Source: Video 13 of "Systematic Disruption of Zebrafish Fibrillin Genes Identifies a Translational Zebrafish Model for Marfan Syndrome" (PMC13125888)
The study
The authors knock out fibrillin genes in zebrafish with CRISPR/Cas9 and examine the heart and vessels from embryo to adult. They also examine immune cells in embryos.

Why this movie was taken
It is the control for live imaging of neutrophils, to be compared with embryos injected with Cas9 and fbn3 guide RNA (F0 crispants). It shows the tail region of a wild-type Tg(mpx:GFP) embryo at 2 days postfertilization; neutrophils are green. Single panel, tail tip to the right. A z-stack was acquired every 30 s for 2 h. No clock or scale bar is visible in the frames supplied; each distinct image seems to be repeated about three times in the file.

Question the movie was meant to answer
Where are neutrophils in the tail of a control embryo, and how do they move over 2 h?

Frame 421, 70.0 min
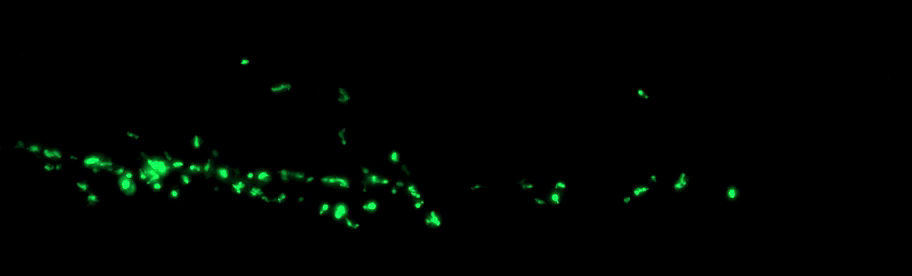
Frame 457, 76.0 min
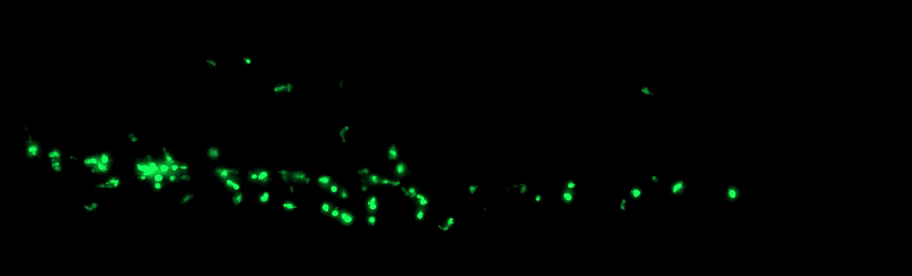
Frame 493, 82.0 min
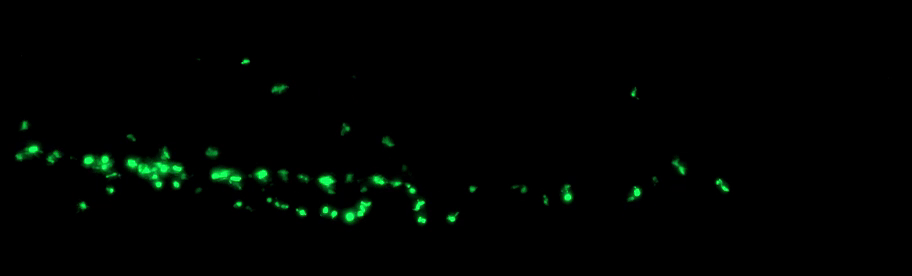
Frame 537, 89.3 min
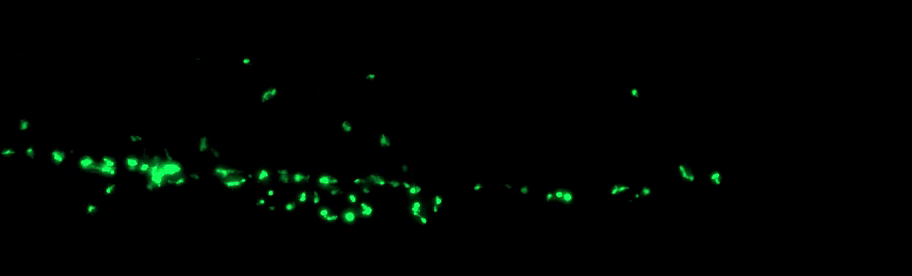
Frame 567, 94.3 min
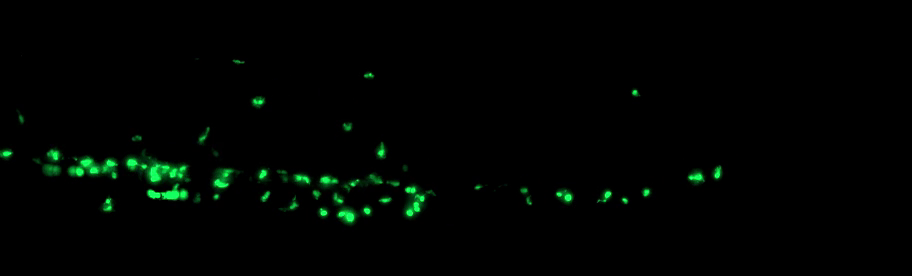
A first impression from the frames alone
One neutrophil followed from sudden arrival to entry into the niche: a possible blood-to-niche homing sequence. Seen: a bright rounded neutrophil appears dorsal to the band at 67.2 min where none was visible, lengthens within a minute, sends broad protrusions dorsally (74-75 min), then stays in a small area for about half an hour. From about 107 min it draws ventrally and merges with the band by 110-112 min, its dorsal process retracting last. Inference: a circulating cell arrested, waited outside, then crawled into the hematopoietic niche. Known: neutrophils can leave blood by selectin/integrin adhesion, and Cxcl12-Cxcr4 signalling helps hold them in this niche. Niche stocking is usually described as local production, so re-entry from blood over about 45 min would be worth describing. The long pause between arrest and entry is the unusual part.

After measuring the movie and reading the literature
White blood cell parks by vessel, enters niche
In one control zebrafish tail, one white blood cell (a neutrophil) appeared suddenly where others stream past in the blood and stayed about 42 minutes while two more joined it and moved off, and then one bright cell, probably the same one, moved down onto the band of neutrophils in the blood-forming tissue.

What could not be tested comes first. There is no vessel marker, no depth and no label for single cells, so lying in the artery, crossing its wall and identity are inferred. The full sequence was seen in 1 cell of 1 embryo.

Neutrophils in the zebrafish tail sit mostly in the caudal hematopoietic tissue, the embryo's temporary blood-forming niche. The arrival above it is real: the site is dark in every image up to 66.7 min and holds a full-brightness round cell at 67.0 min, with no image shift. Neutrophils in flow appear here as chains of dots, and these outline a dorsal and a ventral path around the band. A dorsal streak crosses this region 4-10 px below the cell. Arrest from blood is the best reading.

The 'broad protrusions' at 74-75 min are a second neutrophil. Signal and area nearly double in one step while a reference patch is constant, then the blob splits into two cells at 76 min. Whether that second cell joins the band is unproven: its signal fades at the band edge, and a gain further left overlaps a passing streak. A third neutrophil touches the resident at 106 min and a dim object leaves dorsally. The final entrant could be the wrong cell, but the bright core slides smoothly left while the newcomer stays a dim shoulder; I put identity at 80%.

From 109 to 112.3 min the site loses its signal and the band below gains as much. Such a gain occurs in 7 of 234 windows, six being this event and one a streak. Overlap in projection remains possible. The stay of about 42 min includes a dorsal excursion at half brightness at 79-92 min.

On the dorsal path, 3 of 4 arrival events were at this site; the fourth cell stopped elsewhere for about 3 min and left. That hints at a shared docking place, but later cells may have been caught by the first. None of the 3 other movies shows the sequence, and they contain almost no streaks.

The paper reports only niche confinement in controls. The nearest study shows the opposite direction, from this tissue into the vein after injury. Stem cells settle here from blood and mouse neutrophils return to marrow. In ten searches I found no report of this neutrophil sequence, but each step is of a known kind, and handling could have caused it.

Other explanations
1. Cells swapped at 106-108 min: newcomer enters, resident leaves dorsally as the dim object. For: the resident did halve in brightness when dorsal at 79-92 min, near where the dim object goes. Against: needs a 12.5k to 1.1k loss and a simultaneous newcomer gain; column profiles show the bright core shifting smoothly. 0.2.

2. Rose from a deeper plane or crawled in. Against: zero signal then full brightness in one step; second cell likewise; streaks pass the site. 0.07.

3. Moved ventrally in projection without entering niche tissue, for example along the outside or inside of a vessel. Vessel-surface crawling after injury is documented (PMC7604347). Untestable here. 0.3.

4. Cell division at 73.7 min: signal doubles instead of being shared. Below 0.03.

5. Stage or display artefact: no shift, stable reference patch. Below 0.02.

6. Arrest from mounting, handling or poor flow. Cannot be excluded; this control has far more streaks than the other movies. It would change the meaning, not the event.

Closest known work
Nearest, opened in part: PMC7604347. Live mpx:GFP larvae: almost no circulating neutrophils uninjured; after injury they cross from this tissue INTO the vein, round up and roll or flow, and crawl on vessel surfaces. Same cells and tissue; left as new is the reverse direction, without deliberate injury, in one cell.

Others, all opened in part:
- PMC8453019: CD18 mutants have more circulating neutrophils and fewer at wounds; exit from blood to a wound, not to the niche.
- PMC7491649: mfn2-deficient neutrophils remain in blood; over 99% in hematopoietic tissue or head in controls; no entry event in passages read.
- PMC10427629: caudal neutrophils travel to wounds by vessel and tissue; return not described in passages read.
- PMC6767022: review; mouse neutrophils return from blood to marrow by CXCR4. Same concept, other animal.
- PMC6422921: review; blood stem cells reach this niche by circulation and lodge. Same niche, other cell type.
- PMC4661044: reverse-migrated neutrophils disperse; no niche entry in passages read.

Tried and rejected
- Sudden-arrival detector in four movies: recovers f403. f461 is a streak; the mmc13 hit (f473) lies in a crowded moving cluster. Main-movie hits f397 and f645, off the dorsal path, and the three mmc15 hits were not followed up.
- The f401 streak as the arriving cell one step earlier: plausible, not provable.
- The step scan also flags f415 at x404: this is the resident itself shifting right, so not counted.
- Second cell as a second proven niche entry: rejected as unproven.
- Speeds in microns: no scale given.

